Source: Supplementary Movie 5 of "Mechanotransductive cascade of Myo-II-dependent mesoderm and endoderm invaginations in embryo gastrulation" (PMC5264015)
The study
The authors use early Drosophila embryos around gastrulation to ask how mechanical forces, the motor protein myosin II (Myo-II) and tissue shape changes are related. In some experiments they apply forces with magnetic particles and micro-magnets; the caption mentions no magnetic stimulation for this movie.

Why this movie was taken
It is an unstimulated embryo injected with RNAi against snail (sna), a gene expressed in ventral cells, for comparison with a wild-type movie and a magnetically stimulated sna RNAi movie. Single panel, live spinning-disc imaging; the paper describes such imaging as being of the apical side of ventral (mesoderm) cells. Green is Spider-GFP (Gilgamesh), marking cell membranes and so cell outlines; red is Myo-II-mCherry (sqh-mCherry, the myosin light chain). Stated duration 534 s over 97 frames, so about 5.6 s per frame if evenly spaced. No clock, scale bar or orientation label is visible in the frames supplied; the exact start stage and focal plane are not stated for this movie.

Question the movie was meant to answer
In a sna RNAi embryo without magnetic stimulation, what do the cell outlines and the Myo-II signal do over time?

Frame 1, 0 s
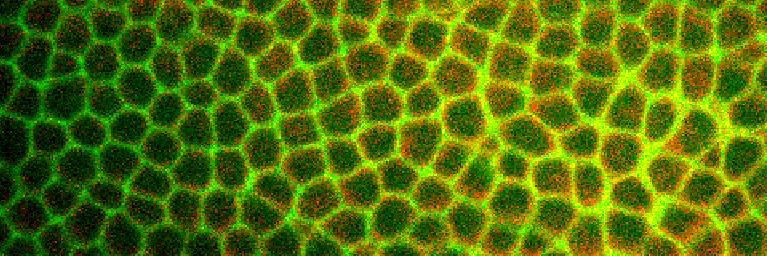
The ventral epithelium of this early Drosophila embryo is a single sheet of columnar cells joined near their apical surfaces, and Spider-GFP outlines each cell. In wild type, the transcription factors Twist and Snail prepare these cells to fold inward as mesoderm. Apical Fog/GPCR signalling and RhoGEF2 activate Rho1 and Rho kinase, which phosphorylates the myosin light chain. Myo-II then pulls on a medial-apical actin mesh, first in Snail-dependent pulses, then in a stabler, Twist-dependent network whose tension passes between cells through adherens junctions. The sna RNAi tests what remains when Snail is depleted and no external force is supplied.

At this moment the sheet is intact and shows no organised constriction: the cells are rounded polygons of varied size, with no furrow and no coherent band of narrowed apices. Myo-II light chain is clearly concentrated along the cell margins, about 2.4 times its level in the interiors, and most cells have a round, Myo-II-poor core. Those cores are probably nuclei, which would place this plane below the apex, where a medial-apical network could not be seen directly even if present. Both markers strengthen together toward one end of the field, which fits embryo curvature or focal depth better than a local rise in Myo-II.

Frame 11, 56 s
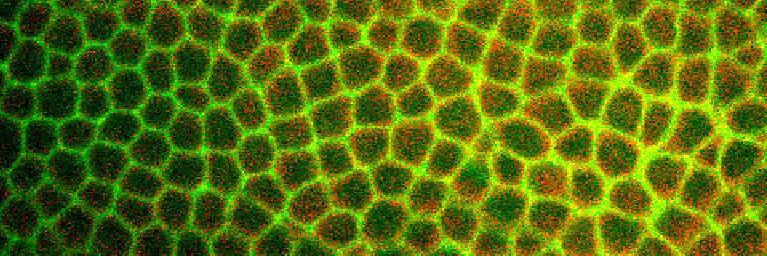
The epithelium makes no furrow and no cell narrows strongly in this first minute, but it is already being stretched slightly as it drifts. Cells at the weakly labelled end move by about a fifth of a cell diameter and cells at the brighter end by less than half as much, all in the same direction and with contacts kept. The smooth gradient points to passive pull or embryo movement rather than individual cells contracting.

Myo-II light chain starts to spread more evenly: its margin-to-interior ratio falls from about 2.4 to 2.1 while Spider-GFP keeps its contrast. In two well-separated small cells the interior rises further from about 40 s, by roughly half. The rise is diffuse and never condenses into a medial patch, so a nucleus slipping out of the plane explains it as well as a weak myosin pulse.

In wild-type mesoderm, medial Myo-II pulses recur on average every 85 s before constriction begins (PMC4445457). No clear pulse here fits loss of Snail-dependent pulsing, but an embryo not yet at constriction stage or a plane below the medial apex could look the same.

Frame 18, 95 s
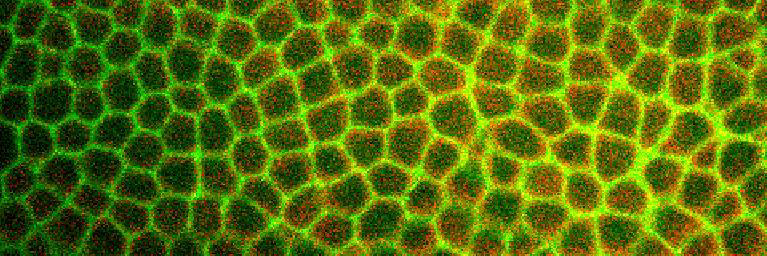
The sheet keeps its contacts while the slow, graded movement continues: by now cells at the weakly labelled end have shifted about a third of a cell diameter, those at the brighter end about an eighth. Part of the motion is therefore bulk carriage and part a gentle lengthening of the field, probably imposed by embryo movement or tissue outside it.

The nearest thing to a pulse is in the two small cells whose interior Myo-II light chain began rising at about 40 s. It stays raised for the whole interval rather than flickering, with no matching change in Spider-GFP. One of them becomes only about 6% smaller and the other does not shrink, and neither draws in its neighbours. A weak, unproductive myosin rise is possible, but a diffuse filling of the interior also fits Myo-II-rich cytoplasm replacing the nucleus in this plane.

The record now exceeds the roughly 85 s mean pulse interval reported for wild-type mesoderm before constriction. Snail depletion is a good candidate for the missing constriction, although stage is unresolved and a plane below the apex cannot exclude apical pulses. Myo-II is still becoming more even between margins and interiors, and no stable medial network is forming.

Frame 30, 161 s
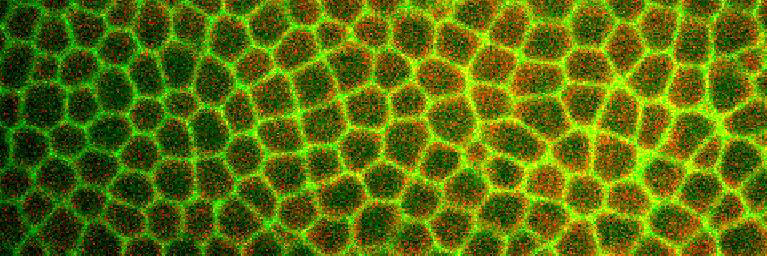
The epithelium still shows no coordinated apical constriction, but it continues to lengthen. The brighter end stops moving at about 110 s while the weakly labelled end keeps travelling, so the distance between them has grown by about 2.5%. A small four-sided cell in the close-packed group enlarges by roughly a sixth, as expected if the cells are being passively widened, the opposite of constriction.

The clearest local change is among the brighter cells, where a blurred patch of Spider-GFP resolves into a small, distinct cell outline beside clearer neighbours. Probably this apex and its membrane folds moved relative to the imaging plane. Myo-II does not build up there, so it is poor evidence for active contraction.

Myo-II light chain remains highest along the outlines, without lasting medial patches, but the excess over the interiors has fallen to about 1.9-fold. Spider-GFP keeps its contrast, so simple defocus does not explain the fall. Nuclei leaving the plane, cortical Myo-II declining, or bleaching of the myosin signal could. A second wild-type pulse interval without constriction strengthens the contrast with active mesoderm, although an early stage could give the same picture.

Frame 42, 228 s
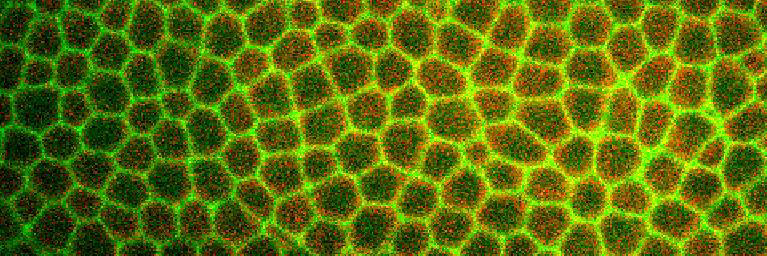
The epithelium does not constrict, but it continues to lengthen and now rearranges slightly. Cells at the weakly labelled end keep moving outward, while the middle slows and the brighter end drifts slightly back the other way. The displacement fades gradually from cell to cell, and the field is now about 4% longer than at the start, a steady change that has built up since the first minute.

At the brighter end a small cell separates from one neighbour between about 160 and 200 s, and the two cells flanking that short contact meet instead. This is a neighbour exchange at a vertex where four cells nearly met. Near the middle, another short contact shrinks until its four cells meet almost at a point. Because the exchange follows the stretch and no Myo-II patch marks either site, it is probably passive yielding of weakly tensed junctions, though this plane could miss apical Myo-II.

Myo-II light chain still lies more along the margins than in the centres, now about 1.7-fold, and continues to even out. A cortical distribution of this kind cannot by itself distinguish Snail loss from a plane below the apex.

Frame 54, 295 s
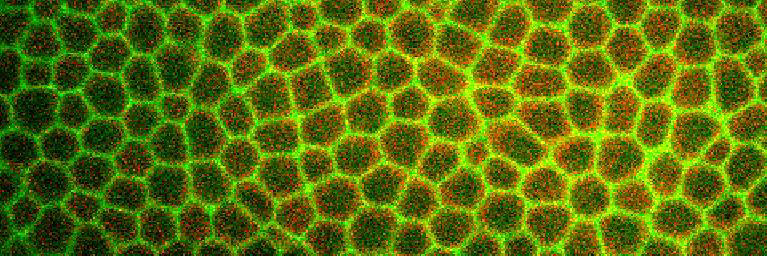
The sheet holds its shape, and the stretch of the weakly labelled end slows almost to a stop: the field gains less than another 1% in length. The cells average about 6% larger in this plane than at the start. A movement that slows without spreading fits a small passive adjustment of the embryo better than sustained pull from an active contractile domain.

The clearest change is at the brighter end. One large cell, hazy along one side at 228 s, gradually gains a rounder, better defined outline. The new contact it has made since the exchange lengthens toward a third of a cell diameter, while the small cell beside it flickers in shape but does not shrink much. Myo-II light chain does not gather in either cell. Probably the junction is relaxing into a stable three-way arrangement and the apex or its membrane folds moved relative to the imaging plane.

Almost five minutes, more than three wild-type pulse intervals, have now passed without a stable medial network or coordinated narrowing. This fits Snail depletion, but the paper's wild-type movie with the same markers also begins with roughly five minutes of open, unfolded sheet, so stage remains unresolved.

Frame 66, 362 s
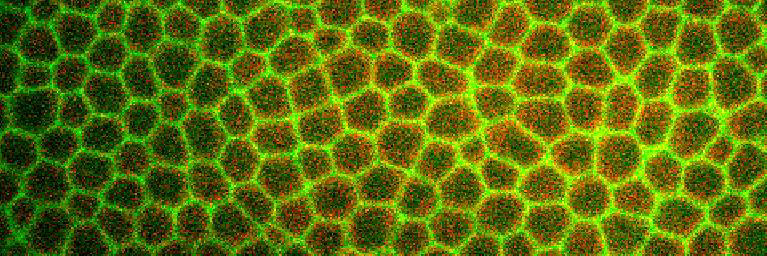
The epithelium is close to still over this minute. The weakly labelled end sits near its greatest stretch, about 5% beyond the starting length, and cells average their largest areas of the movie so far.

Among the brighter cells, two pairs meet at a broad, strongly Spider-GFP-labelled contact. The cells round slightly and the outline between the upper pair sharpens and blurs from frame to frame, without a clear further change of contacts. Near the middle, the four cells that had come to meet at a point begin to open a new short contact between the pair that previously did not touch, so a slow neighbour exchange is starting to resolve there. The small four-sided cell nearby, which had enlarged during the stretch, has begun to give some of that area back. Myo-II light chain varies in grain inside these cells but never gathers into a lasting medial patch, and its margin excess has fallen to about 1.6-fold.

The tissue therefore appears close to mechanical balance, probably held by cortical tension and adhesion, with individual junctions still able to slip. A lack of medial-apical activation, as expected after Snail depletion, fits well. A subapical plane could conceal apical Myo-II, but large-scale constriction should have narrowed these outlines.

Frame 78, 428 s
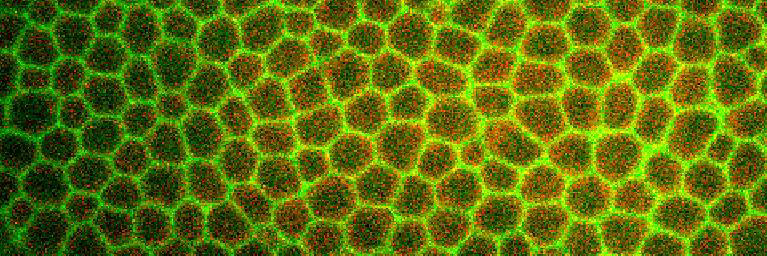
The epithelium stays mechanically quiet through this seventh minute, with no furrow and no group of narrowing apices, and the weakly labelled end neither stretches further nor clearly recoils. The new contact in the middle of the sheet lengthens a little, so the neighbour exchange there holds instead of flickering. The small four-sided cell near it is now about 14% below its largest area, slowly returning toward its starting size. Myo-II light chain does not condense in either place and is spread more evenly than before, about 1.5 to 1.6 times higher along margins than inside, so relaxation of the earlier widening is a better reading than a contraction pulse.

The cells also keep rounded corners, with broad Spider-GFP-rich wedges where three or four of them meet. Probably these wedges are folded or slanting membrane between domed apices. Their persistence gives no sign of the flattening and tightening that a tensed medial-apical network would be expected to produce, although a slightly oblique imaging plane could broaden them too. Snail depletion remains the best-fitting explanation, with embryo stage still unconfirmed.

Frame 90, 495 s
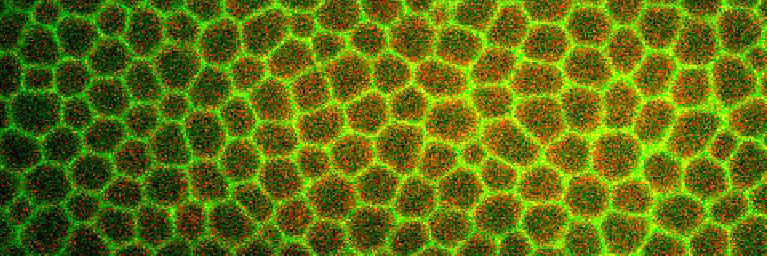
The epithelium has no furrow or cluster of narrowed apices after more than eight minutes, but the slow stretch now starts to reverse. Cells at the weakly labelled end move back by a small fraction of a cell diameter while the brighter end stays put, and average cell area falls slightly. A partial return without local Myo-II fits passive relaxation, or a slight change of embryo tilt.

The smallest cell among the brighter ones is a useful test, because an apex that had begun to constrict should keep shrinking. It does become smaller, by roughly a tenth, as its outline blurs and sharpens. No Myo-II condenses in it and its neighbours are not drawn in. An apex sinking or tilting through the imaging plane could account for this, although a weak, isolated narrowing cannot be excluded. The elongated cell beside it carries a hazier, Myo-II-richer side through most of the interval. Spider-GFP is hazy there too, so that side is more likely a sloping membrane or the shoulder of a domed apex than a contractile patch.

With no mechanical stimulus applied, the sna-depleted tissue shows no coordinated constriction by itself, although embryo stage remains unconfirmed.

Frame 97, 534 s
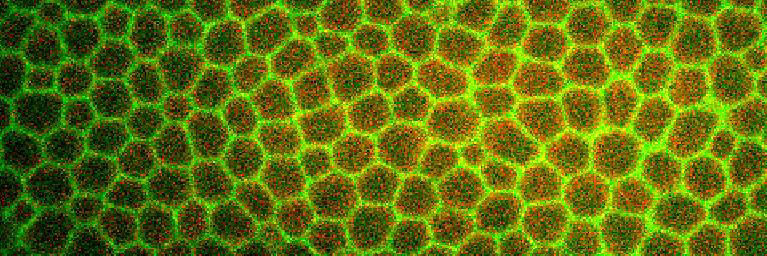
The epithelium ends the movie unfolded, with little net change in average cell area but not quite as it began. The weakly labelled end continues to ease back, so about a fifth of the earlier stretch has been lost. In the middle of the field, a small four-sided cell ends about 20% below its largest area, reached near 220 s, and close to its starting size; it has swollen and subsided with the stretch. Another small cell near it ends about a quarter smaller than at the start while a neighbour has grown by about a third, and the contact gained there now spans about a third of a cell diameter. These are local redistributions of area, without a Myo-II patch and without spread to surrounding cells.

Myo-II light chain is now only about 1.4 times higher along margins than inside, against 2.4 at the start, while Spider-GFP contrast has barely changed. Loss of cortical Myo-II, nuclei leaving the plane or bleaching could contribute; none looks like assembly of a contractile network.

Nearly nine minutes without a lasting Myo-II patch or a furrow fits a failure to engage the apical contractile network without Snail. In other work, magnetic pulsing of snail embryos stabilised Rho kinase and Myo-II and induced constriction and invagination (PMC7043108), so much of the machinery is probably present but untriggered. This movie cannot test that directly, and without a confirmed stage or an apical plane it does not prove that Snail loss is the cause.

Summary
In wild-type mesoderm, Snail-dependent Myo-II pulses and then a Twist-dependent medial-apical network shrink the cell apices, and junctions spread that tension until the sheet folds. Here, with Snail depleted and no force applied, the epithelium stayed unfolded for the stated 534 s. From the first minute, cells at the weakly labelled end moved farther than those at the brighter end, so the field lengthened gradually by about 5%, levelled off after about 295 s, and gave back about a fifth of that stretch after 428 s. Average cell area rose about 6% and then eased slightly. Two small cells held more diffuse Myo-II light chain inside from about 40 to 105 s, with little or no narrowing. Among the brighter cells, a small apex became distinct by about 161 s, probably by moving relative to the imaging plane. Most contacts lasted, but a neighbour exchange occurred at the brighter end between about 160 and 200 s, and a slower one in the middle passed through a four-cell vertex and opened a new contact from about 350 s. A few small cells lost area slowly while neighbours grew. Throughout, Myo-II light chain became more even, its margin excess falling from 2.4-fold to 1.4-fold while Spider-GFP contrast held.

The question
Without magnetic stimulation, the outlines show drift, slight stretch and partial return, and a few local exchanges, but no coordinated constriction and no furrow. Myo-II light chain forms no clear pulse, lasting medial patch or connected network, and fades from the margins relative to the interiors. The 0, 95, 228, 362 and 534 s frames show this. The movie answers clearly that organised constriction is absent, but only partly for Myo-II: round Myo-II-poor cores, probably nuclei, suggest a plane below the apex, and in the paper's wild-type movie medial patches appear where the apical surface itself is grazed. That wild-type sheet also stayed open for about five minutes before furrowing, so stage matters. Another movie of the paper (Supplementary Movie 10) follows the same cells through the same sequence but states 774 s, so absolute rates here are uncertain. Attribution to Snail loss needs stage- and depth-matched wild-type and stimulated sna RNAi movies.

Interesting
Myo-II light chain evens out between margins and interiors in nearly every cell. Cortical Myo-II may be declining, nuclei may be leaving the plane, or the myosin signal may be bleaching under a rescaled display. I am confident of the change in ratio, but not of its cause. Z-stacks with a nuclear marker and unscaled intensities would separate these.

Cells exchange neighbours at two vertices where four cells nearly met, without any visible Myo-II build-up. They may yield passively to the stretch because the junctions are under low tension. I am fairly sure of the exchanges in this plane, but they may not occur at the adherens junctions. An E-cadherin marker in Z-stacks, plus laser cuts to compare recoil with wild type, would test this.

The stretch begins early, fades from cell to cell, stalls and partly reverses. It could be a passive response to tissue outside the field, spread by adhesion. Confidence in this cause is low, because embryo tilt could mimic it. Wider-field volumetric tracking, with ablation between the sheet and its neighbours, would separate pulling from tilt.

